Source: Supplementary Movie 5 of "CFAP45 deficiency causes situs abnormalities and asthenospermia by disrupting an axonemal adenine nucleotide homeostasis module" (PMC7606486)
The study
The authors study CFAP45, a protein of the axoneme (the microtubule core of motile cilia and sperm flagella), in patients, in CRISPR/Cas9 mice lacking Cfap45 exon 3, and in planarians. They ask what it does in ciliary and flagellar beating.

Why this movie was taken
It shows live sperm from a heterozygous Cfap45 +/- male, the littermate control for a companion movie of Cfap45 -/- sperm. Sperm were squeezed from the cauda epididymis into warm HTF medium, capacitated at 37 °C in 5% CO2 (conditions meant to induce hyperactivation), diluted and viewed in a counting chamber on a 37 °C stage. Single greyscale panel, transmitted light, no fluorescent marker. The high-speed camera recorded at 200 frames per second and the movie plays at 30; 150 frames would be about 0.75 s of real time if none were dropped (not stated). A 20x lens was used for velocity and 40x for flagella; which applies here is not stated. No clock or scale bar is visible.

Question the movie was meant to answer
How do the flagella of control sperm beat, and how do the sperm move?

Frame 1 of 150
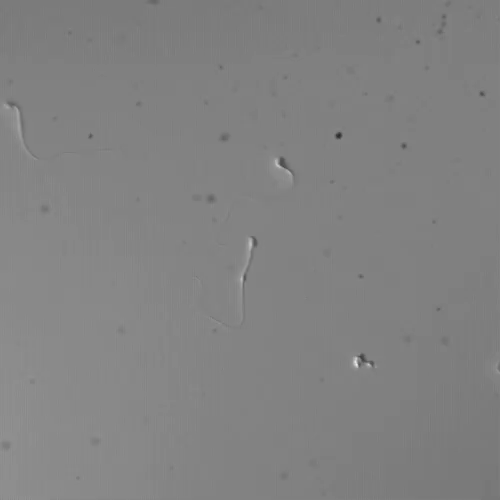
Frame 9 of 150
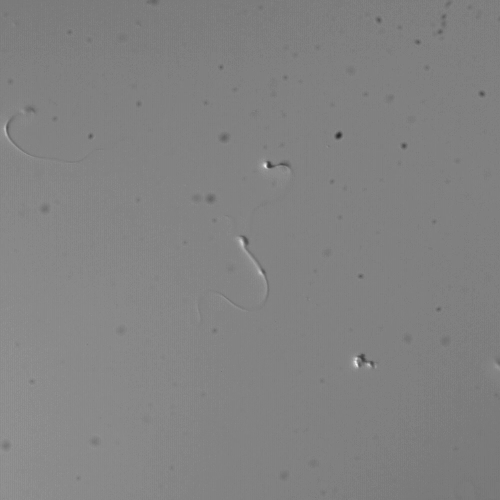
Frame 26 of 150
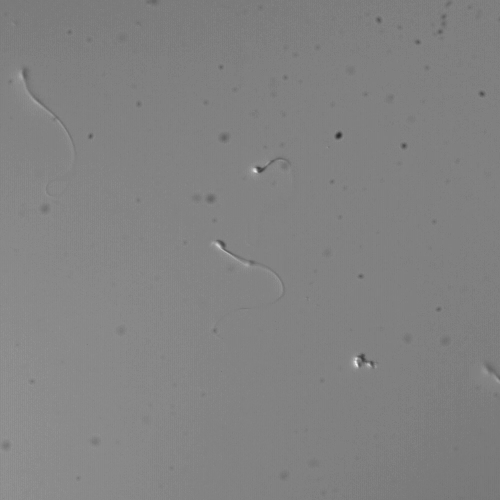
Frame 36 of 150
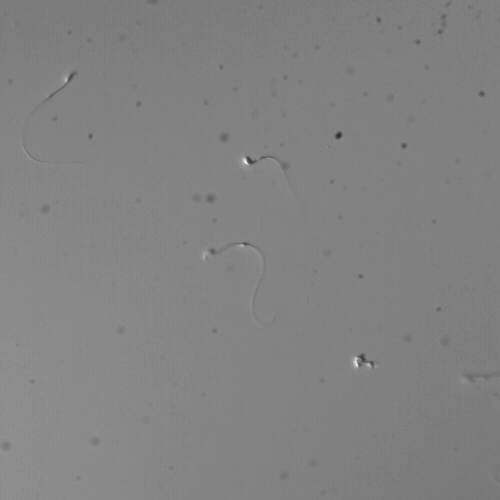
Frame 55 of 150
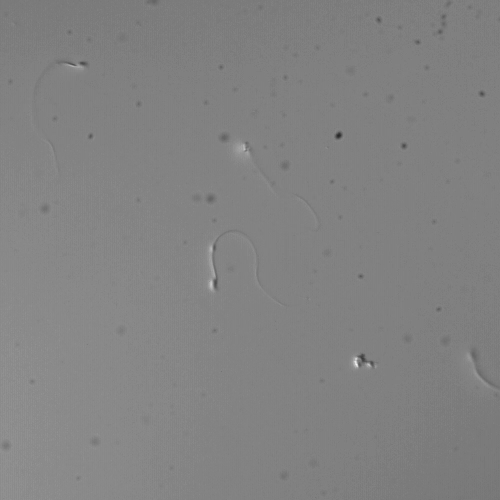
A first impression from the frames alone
Dominant bend and turning sense both flip partway through, around a focus change. Frames show: up to about frame 43 the visible proximal arch keeps one concave side, the same as the lower cell's favoured side, and the heading turns slightly in the lower cell's direction (frames 5 to 30). At frames 47-58 the flagellum straightens and the head blurs. From frame 60 the large bends are mostly concave to the other side (clear at 86, 103-115 and 128-137; frames 72-77 are an exception), and the cell turns the opposite way until it faces roughly backward relative to its early heading. Inference: the cell either rolled about half a turn, showing its other face with the same dynein bias, or switched which doublet side dominates. The joint flip with a focus change favours a roll. Earlier notes treated the path as a single arc and the reversals beat by beat. Established: in other work, non-rolling mouse sperm circle in the sense set by the face that is up (PMC4354980).

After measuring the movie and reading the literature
One sperm's bend bias flips; roll not shown
One of four control mouse sperm bent its tail steadily to one side, straightened, and then bent mostly to the other side while turning clockwise; tipping and rolling over, already described in mouse sperm, is the likeliest cause, but the side of the head facing up could not be read.

In one of the four sperm in this control movie, the side to which the proximal tail bends reverses, once. The test that would show why, reading which face of the head is up, could not be done: the hook is visible in the lower cell but not reliably in the upper one, which is blurred from about frame 88. The cause is therefore inferred.

What is seen: the upper cell, traced in every frame, bends to one side at frames 4-43 (mean -57 degrees), is nearly straight at 46-53, and bends mainly to the other side from 79 (mean +43). Averaged over a beat, the sign changes once, near frame 51-57. It is not clean: negative bends return at 72-78 and after about 135. The lower cell's average hovers just below zero and crosses it five times by small amounts. Sampled traces show no lasting reversal in the left or right cell, the right one being scored only from frame 76. Drift and splicing are excluded.

The claimed reversal of turning is not established. The later clockwise turn is large, but the early opposite turn is 26 degrees, less than one within-beat swing. Nor does bend sign simply predict turning here: the left cell turns clockwise with near-zero sampled mean bend.

The first reader missed that the early arch is almost static while the distal tail repeats about every 8 frames; later beats come every 22-23 frames. With the compact head, this suggests the cell was first tilted out of the plane, so its early "dominant side" may be partly projection.

A tip-and-roll is still the best reading, at about 60%. The straight tail and bright head at the transition match a published signature of mouse sperm changing face, with linked reversal of turning, in free and tethered cells. Against it, the head looks hooked to the same side as the lower cell's at frames 71-79, and the period changes although published rolls barely altered it. In the knockout movie, one traced cell also passes from a left loop through a straight stage to a mirror-image right loop without turning, which a slow two-sided beat would explain. Straightening plus side change is thus not specific to a roll. A real change of beat mode stays at about 20%.

The source paper's mouse sperm panels give amplitude, motility and velocity, without time order or head face; circular paths are plotted for human sperm only. One event with a close published precedent makes this a known kind of behaviour, of low interest.

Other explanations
1. The early arch is mainly a projection of a tilted or edge-on beat, so there was no measured in-plane bias to flip. For: compact head, static proximal arch, faded tail. Against: distal tail makes clear in-plane loops. About 0.5 as a contributor; overlaps with the best explanation.

2. True switch of bend side or beat mode without a change of face. For: period ~8 to ~22.7 frames, unchanged-looking hook at 71-79, mirror-shape change in a knockout cell without turning. Against: head flash and out-of-plane early geometry coincide with it. About 0.2.

3. Change or release of a head attachment that redirects the cell without half a turn of roll. For: head tips at 44-50. Against: does not by itself reverse the later bias. About 0.15 alone. Attachment itself was not tested.

4. Stage, focus or file artefact. Against: drift about 1 px or less, no splice; no matching reversal in the lower cell. Below 0.02.

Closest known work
Nearest: PMC4354980 (Babcock 2014), opened, passages read. Same: mouse sperm; face sets circling sense without exception in >50 cells; sparse rolling abruptly reverses the path; a tethered cell reverses spin when its face changes; linear waveform and bright head mark the transition, also in hyperactivated cells. Differs: face scored there, not here; frequency barely changed there, changes here. Left as new: nothing established; only an unexplained period change in one cell.

PMC6023239 (holography), opened, keyword passages: large Z excursions and roll/counter-roll each cycle; supports the projection caveat.

Search openings only, not opened: PMC8387022 and PMC11809349 (rolling lets asymmetric beaters swim straight); PMC4448887 (frequency falls in drug-hyperactivated adhered human sperm).

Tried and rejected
Hook-side scoring: readable in lower cell, ambiguous in upper. Full-length tracing for foreshortening: traces broke off in the faint tail, lengths not used. Head net intensity as a roll clock: many changes, not specific. Mean bend sign as predictor of turning: failed in the left cell (about 250 deg CW, mean bend +4). Early comparison of detrended with raw SD was unequal; redone like for like. First sheets saturated.

